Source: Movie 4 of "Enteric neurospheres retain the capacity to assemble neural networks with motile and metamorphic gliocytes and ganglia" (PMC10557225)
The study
The authors dissociate gut from day-14 mouse fetuses, grow neurospheres (spherical aggregates containing enteric neural stem cells), and compare two media, neurosphere medium (NSM) and self-renewal medium (SRM), for how neurospheres form and how their cells behave afterwards.

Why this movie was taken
It follows one neurosphere live after plating, alongside fixed and immunostained samples. A single neurosphere is grown adherently in SRM; in these experiments neurospheres were made in NSM and plated on fibronectin-coated surfaces. This is label-free transmitted light, so no colour or marker identifies cell types. An automated microscope (10x objective) took a grid of images overlapping by 15% every 3 min for 24 h, stitched into one panorama per time point; tile seams may show. There is one panel and no printed clock; time from plating to the first frame is not stated. Red open arrows were added by the authors. Scale bar 250 µm.

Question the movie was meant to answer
What do the cells of a plated neurosphere, and any processes they form, do over about a day, and how do these relate in space and time?

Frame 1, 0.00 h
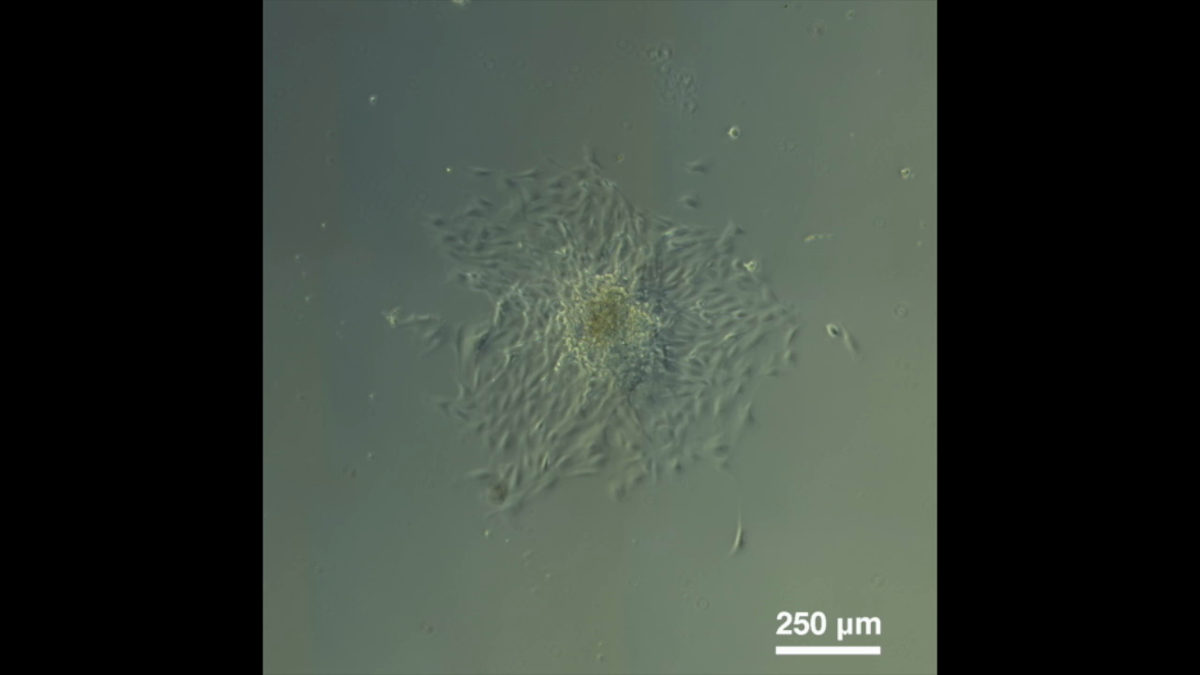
The neurosphere is an aggregate of fetal gut cells that contains enteric neural crest-derived stem cells and their neuronal and glial progeny, and preparations like this usually carry some gut mesenchyme too. In other work, such spheres settle on fibronectin through integrins. Flat, motile cells then crawl outward, and neurons extend neurites over them or along the matrix. In the fetal gut, migrating crest cells lead and neurites follow close behind, serving as tracks for later cells (PMC4101823). The experiment asks whether cells and processes leave the sphere together, in sequence or along shared paths.

This sphere has already attached and is well into spreading, so the movie starts some time after plating. A dense core about 250 µm wide, still several cells thick and so dark at its centre, is ringed by small, refractile rounded cells. Elongated cells have spread from it into a roughly radial sheet nearly 0.9 mm across, with lobes and a gap on one flank. Spindle-shaped cells point outward at the rim, and a few lie beyond it. Within the sheet, thin bright strands run out from the core, especially on the side with the gap; these are probably early neurites or chains of small cells on top of the flat layer, but without markers neither their identity nor that of the sheet cells can be settled.

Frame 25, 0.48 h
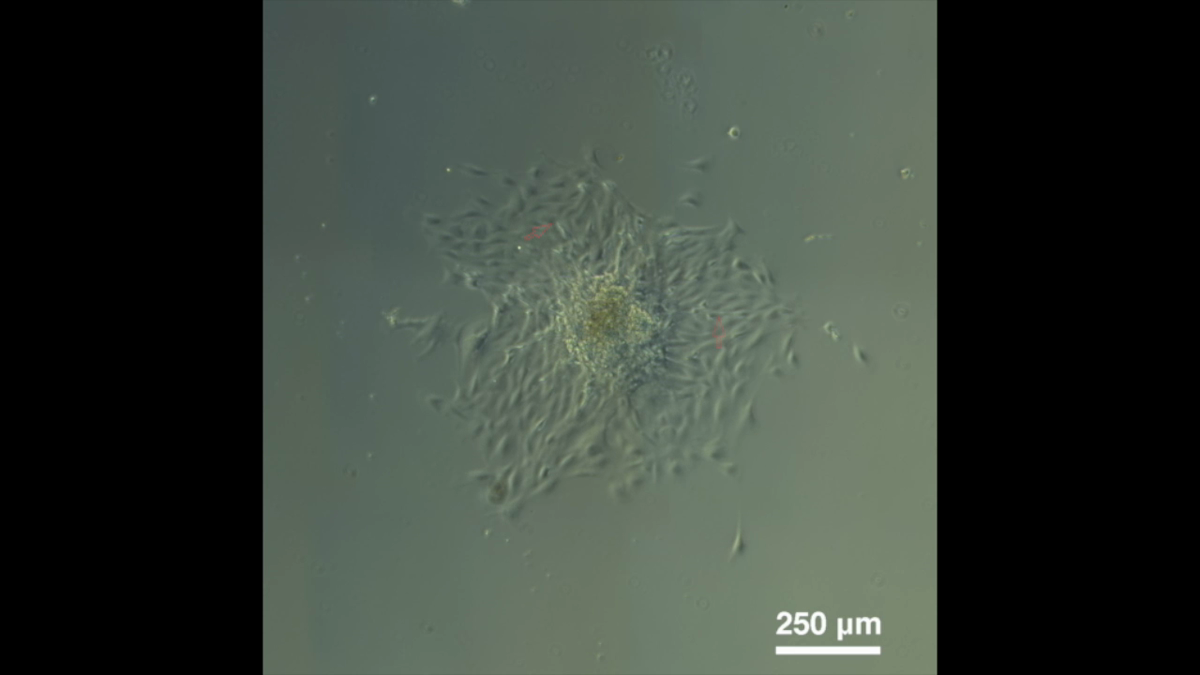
Cells at the edge of the outgrowth divide and crawl while the sheet as a whole barely advances. Beyond the flank opposite the gap, a refractile cell just behind the outermost spindle cell becomes a compact sphere by about 0.3 h, elongates at 0.42 h and is two-lobed by 0.48 h. One sphere becoming two lobes within minutes, after losing its grip on the matrix, fits mitotic rounding and cytokinesis. Its neighbour meanwhile crawls roughly 45 µm outward and leaves it behind.

At the rim of that same flank, a bright body already lobed at 0 h flattens within about 15 min, and two elongated cells lie side by side in its place. These are probably daughters respreading, though any cleavage came before the first frame. Beyond the lower rim, a lone spindle cell moves about 15 µm farther from the sphere and keeps a long, thin process trailing behind, so at least some slender processes here are tails of motile cells and not necessarily neurites. The core and its strands hold their arrangement. The authors' two arrows appear within the sheet, but no clear change marks those sites yet.

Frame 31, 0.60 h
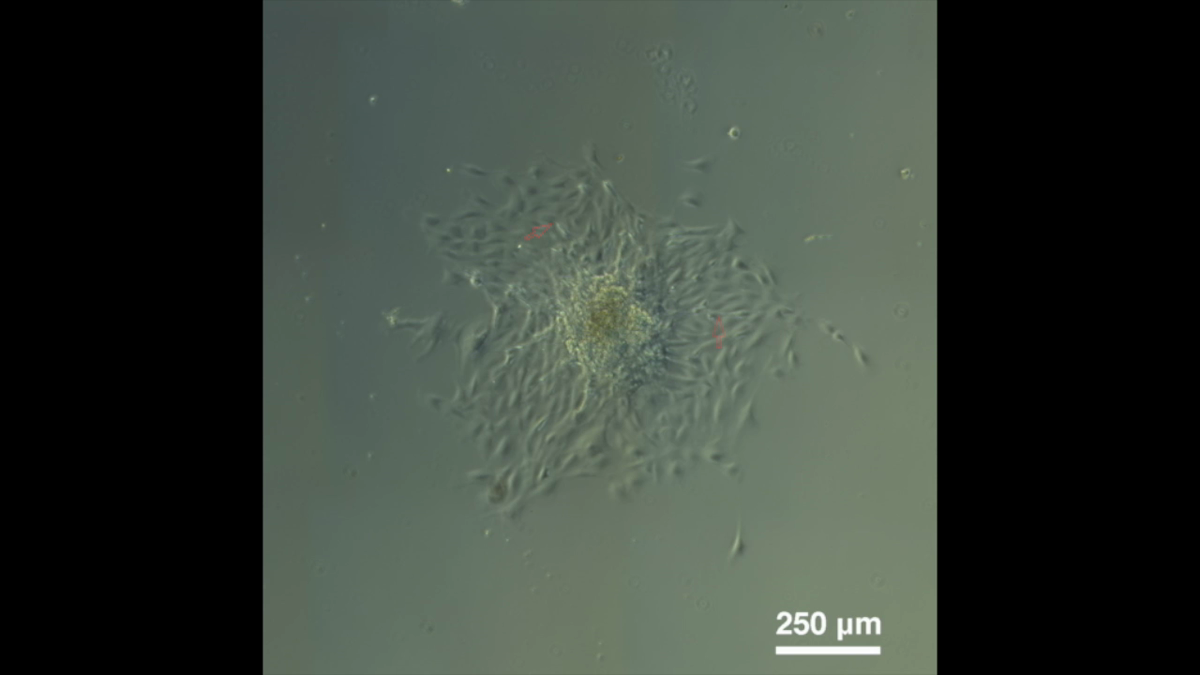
Over these seven minutes the daughters of the cell that has just cleaved beyond the flank opposite the gap regain their grip on fibronectin. The two refractile lobes lose their brightness and stretch into two slender, darker bodies in line, one putting out a thin process toward the sheet and the other pointing toward the outermost cell. Because a single sphere preceded the two lobes by only minutes, respreading after cytokinesis explains them better than two touching cells flattening together. With the leader ahead of them, the three now form a loose file pointing away from the sphere, so division adds cells beyond the rim as well as migration.

At the gap-side rim of the upper sheet, another cell is becoming bright and rounded. The strands beside the gap keep their course and branching. One strand below the core stands out more, but it lay there already and a small focus shift could explain this, so it is not evidence of neurite growth.

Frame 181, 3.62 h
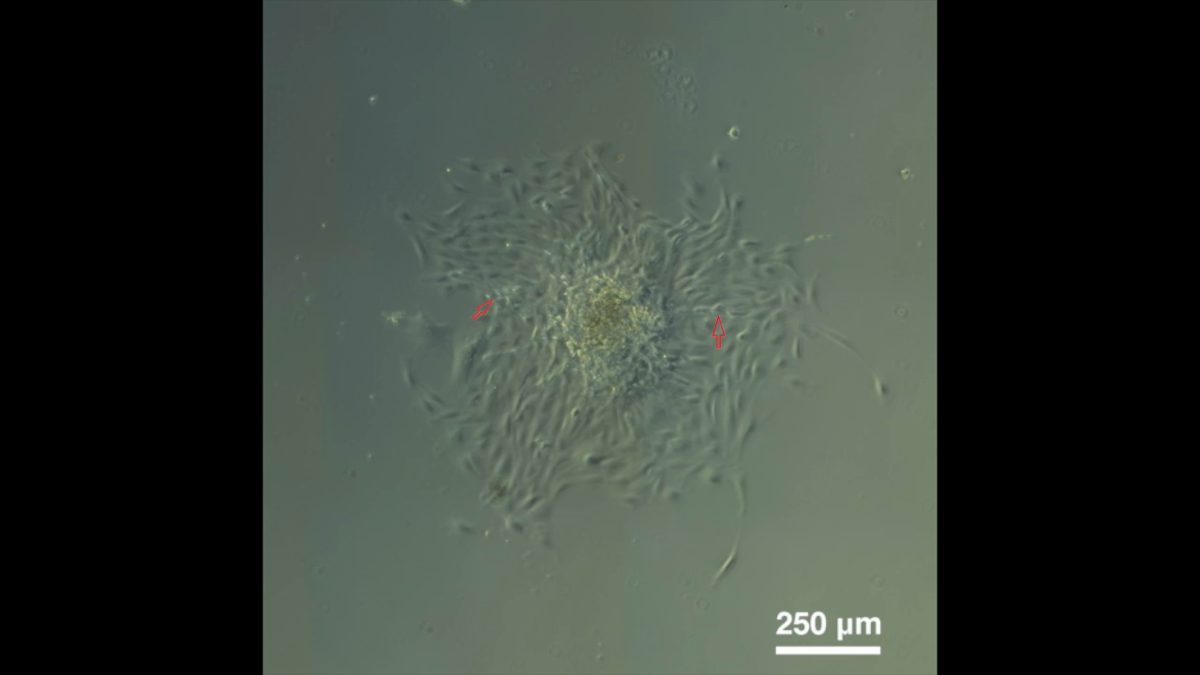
The outgrowth spreads by crawling and division while one of its strands is lost. Over three hours the rim advances roughly 50 µm. The lone cell beyond the lower rim also moves about 50 µm and now trails a thin line to a slender sheet cell reaching after it. Beyond the flank opposite the gap, the outermost cell gains about 90 µm. A long spindle cell, probably one of the recent daughters, follows behind it and is joined to it by a thin line, so the link to the sheet is partly a second cell.

Two more cells divide. At the gap-side rim, a sphere becomes two-lobed at about 1.2 h and leaves two bodies. Near the opposite rim, a flat cell rounds up by 1.5 h, cleaves at about 2 h, and two slender daughters lie side by side soon after.

The strand that bordered the gap is intact at 1.9 h, then thins and breaks into short remnants by about 2.6 h. The pieces stay along its old course, so gradual loss of adhesion or movement out of focus fits better than an elastic recoil. Other strands around the core also fade, so these were not fixed tracks.

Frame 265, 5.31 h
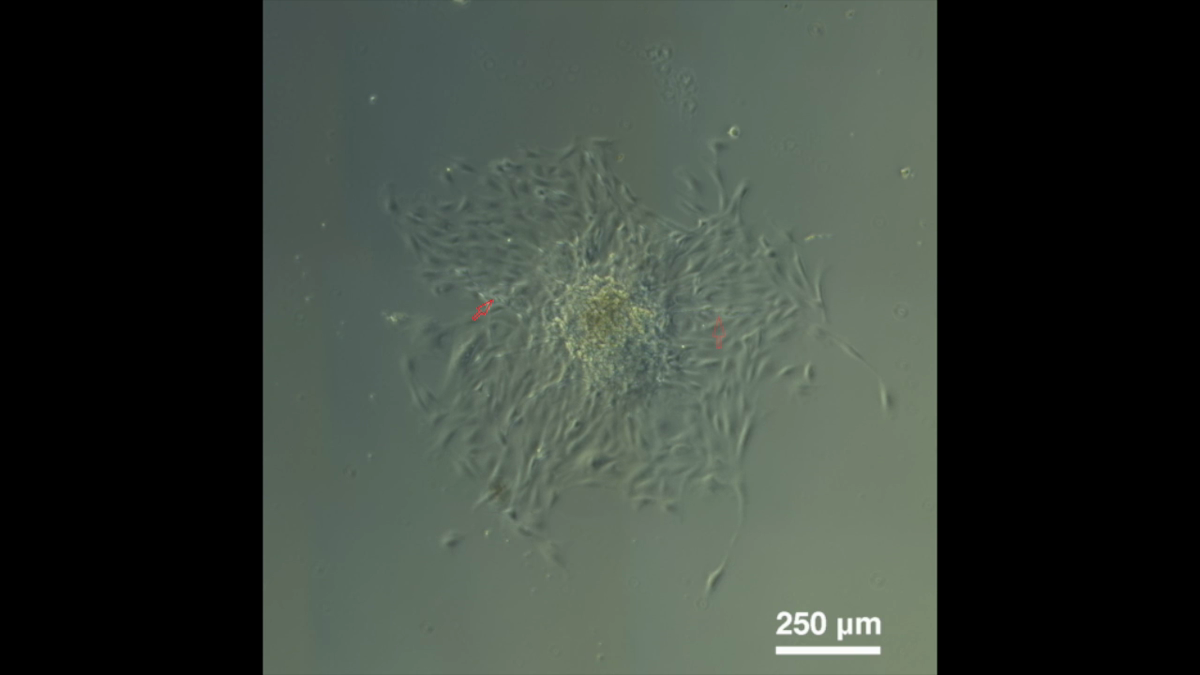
The outgrowth keeps widening by crawling, led by cells that stay linked to others behind them. The lone cell beyond the lower rim moves about 50 µm in 1.7 h, its body shortening while its long trailing process persists. On the flank opposite the gap, the outermost cell gains about 30 µm. The spindle cell behind it moves outward too, joined to it by a thin line and to the rim by its own rear process. Continued movement with these lines intact shows that the cells need not release every rear contact to migrate.

Near the gap, the small refractile cells beside the former strand sit roughly 30 µm farther out on the flat layer. A strand on the core's lower gap-side edge becomes more distinct; growth, bundling or focus could explain this.

At the upper rim, one cell divides: it rounds up at about 4.6 h, stays spherical until 5.0 h, is two-lobed by 5.2 h, and two bodies are flattening by 5.3 h.

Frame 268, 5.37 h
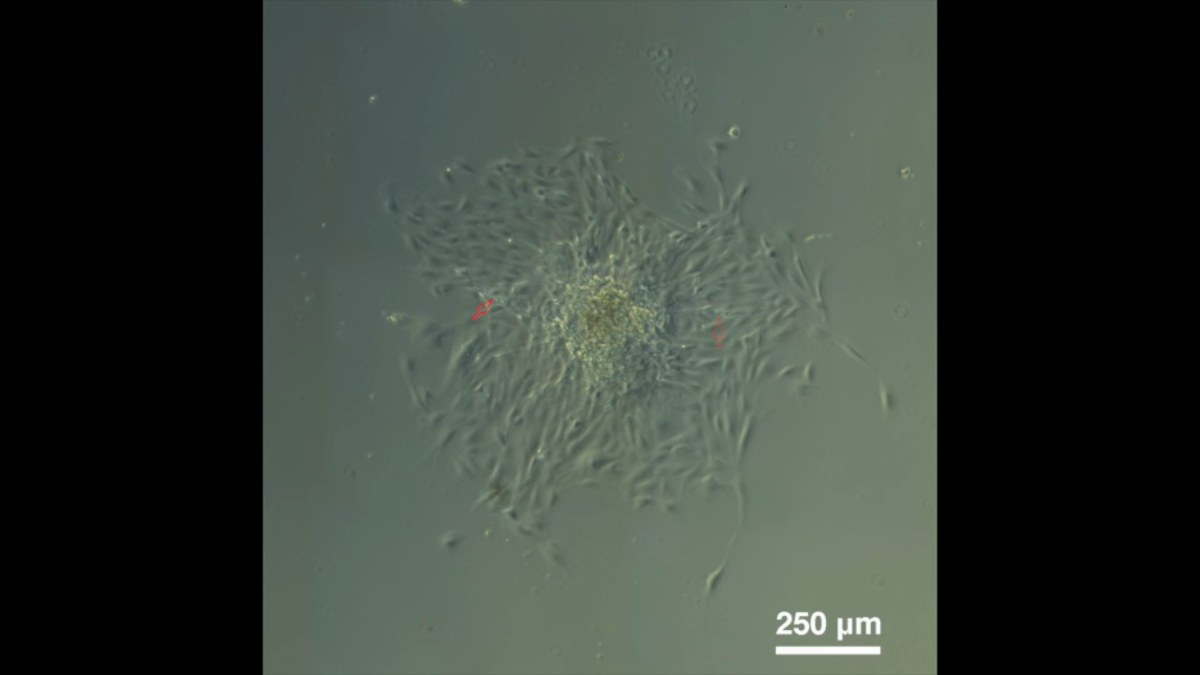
The outgrowth does not visibly change over these four minutes, which fits the pace of its migration. The leading cells had been advancing at about 20-30 µm per hour, so they would be expected to cover only about 2 µm here, roughly the smallest shift these images can show. Both outermost cells, below the sheet and beyond the flank opposite the gap, keep their shape and their thin connections to the cells behind them. Neither connection snaps or retracts, so any tension is still being held by adhesions.

At the gap, the small refractile cells beside the author's arrow hold their places and neither extend nor retract, so any outward movement of theirs is slow or intermittent. The faint brightness changes outside the sheet come from illumination and stitching and do not show cells spreading into the gap.

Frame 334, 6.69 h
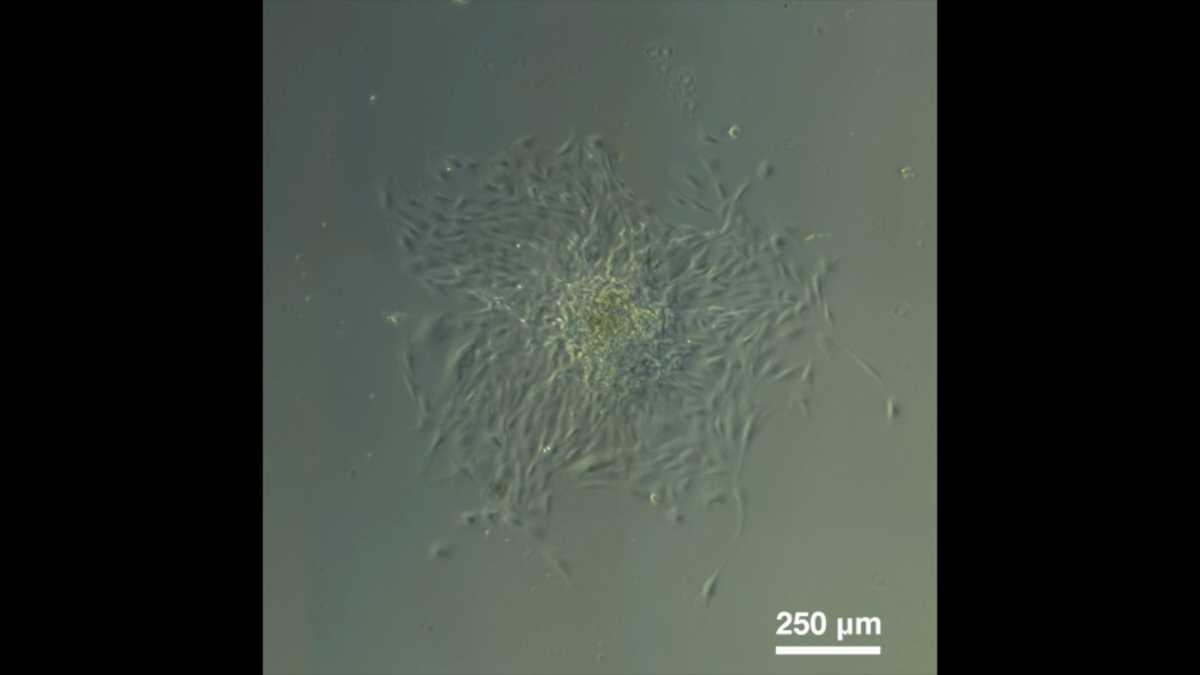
A straight, radial strand becomes clear between the core and the small refractile cells near the gap. It is a bead-like row at 4.8-5.3 h, a continuous line by 5.6 h, and now about 130 µm long. It runs outward from the core, unlike the earlier strand along the gap's edge, so it is a new connection. Neurites extending between core and cells, or small cells linked in a chain, could both produce it. Below the core, a small refractile cell beside another strand is a sphere at 6.3 h and two small spheres by 6.45 h, which fits division; dividing small cells make it unlikely that all of them are finished neurons.

The two outermost cells gain about 25-30 µm each in 1.3 h. On the flank above the core and away from the gap, one cell moves some 70 µm, its rounded body trailing a process. A neighbour loses its long connection and lies apart, so tethering is not obligatory.

Opposite the gap, one sheet cell is rounded at 5.8 and 6.0 h but no longer at 6.25 h, which fits mitosis. Another, at the lower rim, is rounded from 6.0 h and stays so; division or detachment are both possible.

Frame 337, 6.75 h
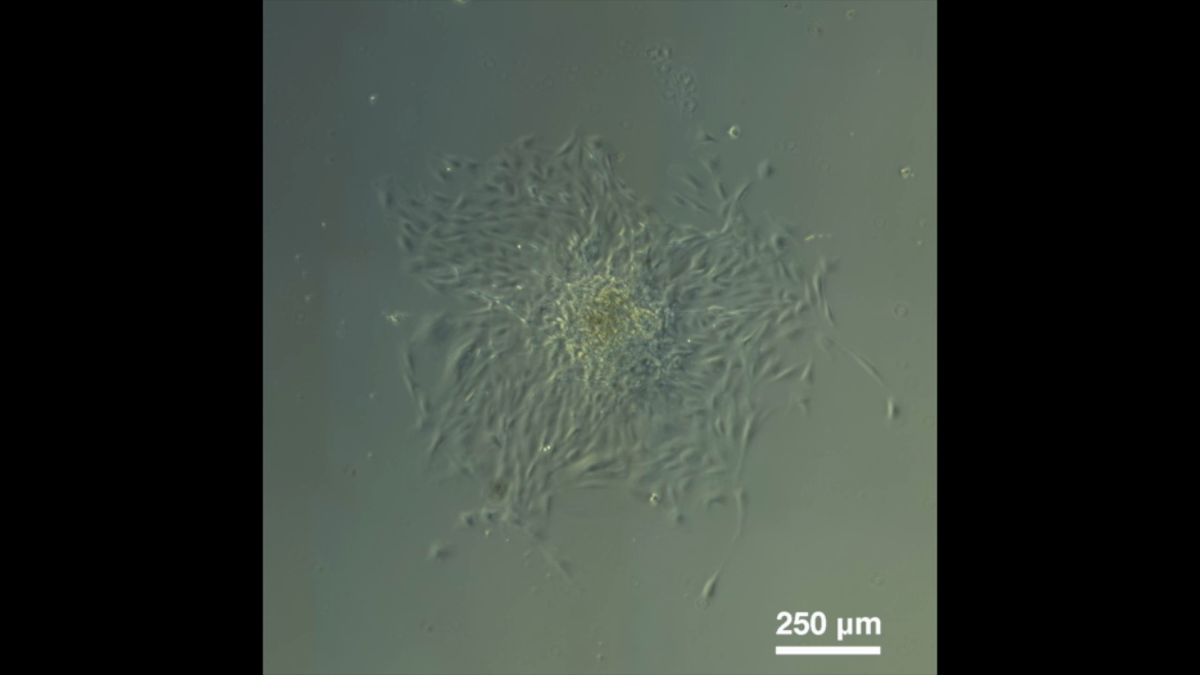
The outgrowth shows no resolvable change over these four minutes, as expected for cells that were advancing by only about 20 µm per hour in the preceding stretch. Both outermost cells keep their shape and their links to the cells behind them, so their front and rear adhesions are still holding.

The radial strand between the core and the gap keeps its course and its beaded, refractile bodies. It has now lasted more than an hour, which makes a passing focus effect a less likely explanation, though neurites and a chain of small cells remain equally possible. It neither lengthens nor recoils measurably, so any tension along it is balanced by its anchorage for now.

The cell at the lower rim is still rounded, about 45 min after it rounded up. That is still within the usual length of mitotic rounding in mammalian cells, but no daughters have appeared, and a detaching or dying cell would look the same.

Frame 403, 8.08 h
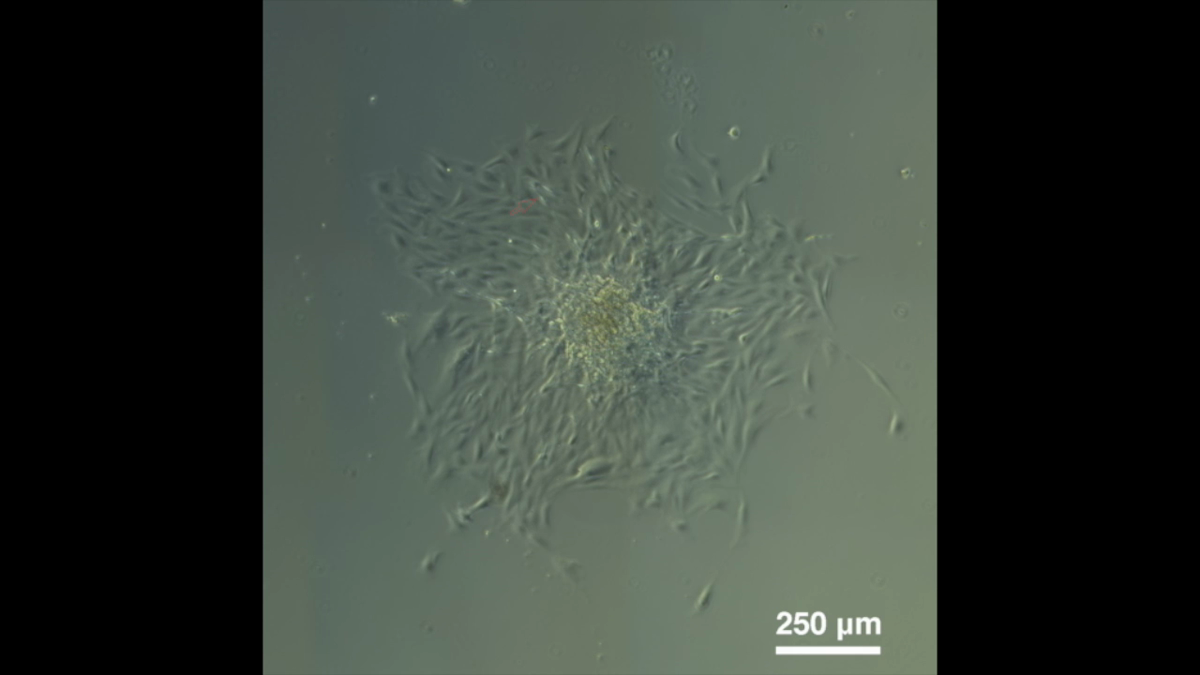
The rounded cell at the lower rim divides: it becomes two-lobed at about 6.8 h, some 45-50 min after rounding, and the two bodies flatten over the next hour. The leading cells keep crawling. The outermost cell opposite the gap advances almost 40 µm in 1.3 h, with its spindle-shaped follower behind it and still linked to the rim. The lone cell below gains about 25 µm, while its line to the follower fades to a faint trace; it has thinned or let go. Above the core, a cell lying apart from the sheet travels about 70 µm sideways along the rim, not outward. In mouse gut, solitary crest cells wander much like random walkers and need contact to migrate directionally (PMC4101823); this single cell is consistent with that, but its identity is unknown.

The radial strand beside the gap loses its straight course from about 7.4 h and ends as short, branched refractile bodies, so it is being dismantled or contracted, though focus may contribute. A thin strand on the opposite side of the core also looks fainter. The authors' new arrow marks small refractile bodies in the upper sheet.

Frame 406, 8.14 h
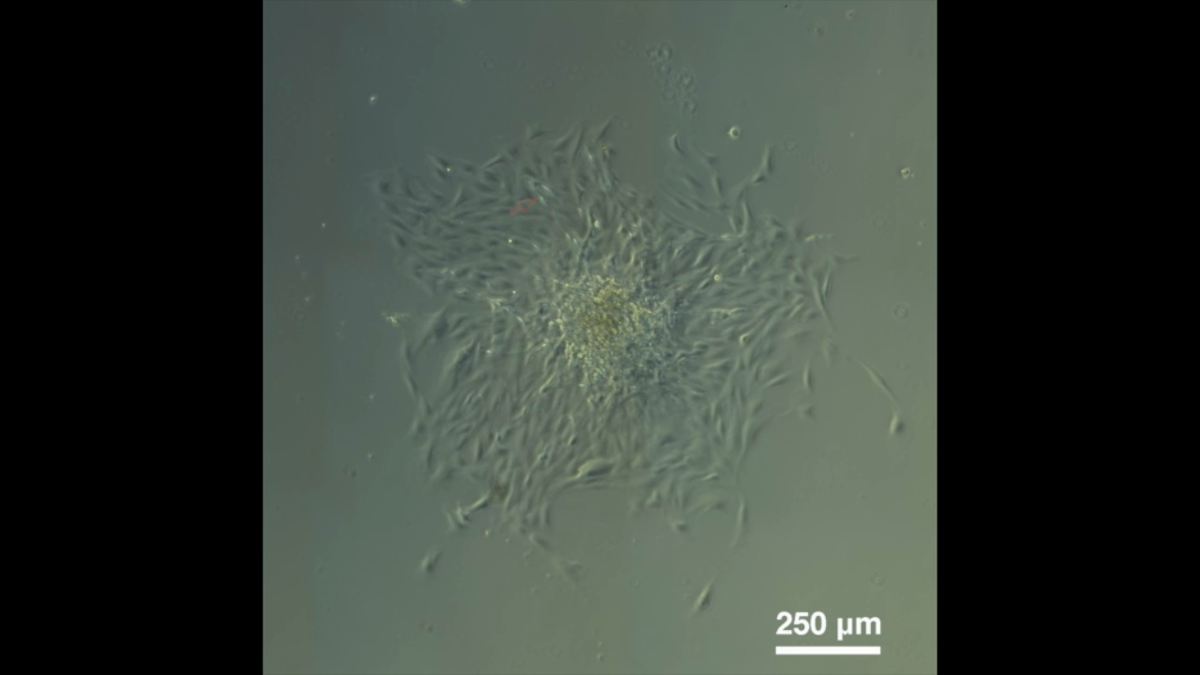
The outgrowth shows no resolvable movement over these four minutes, as expected for leading cells that had been averaging roughly 20-30 µm per hour and would cover only 1-2 µm here. The outermost cell opposite the gap and the lone cell below the sheet keep their positions and elongated shapes, so neither has recoiled. The rear process of the spindle cell following the first looks fainter near the rim, but neither cell body shifts, so a contrast change is more likely than a break.

Beside the gap, the short, branched refractile bodies at the former strand neither re-extend nor retract further. Its dismantling has therefore paused or is too slow to see in this interval. The refractile cells at the authors' arrow also stay in place, so nothing yet shows whether they are migrating neurons, glia or precursors on top of the flat layer.

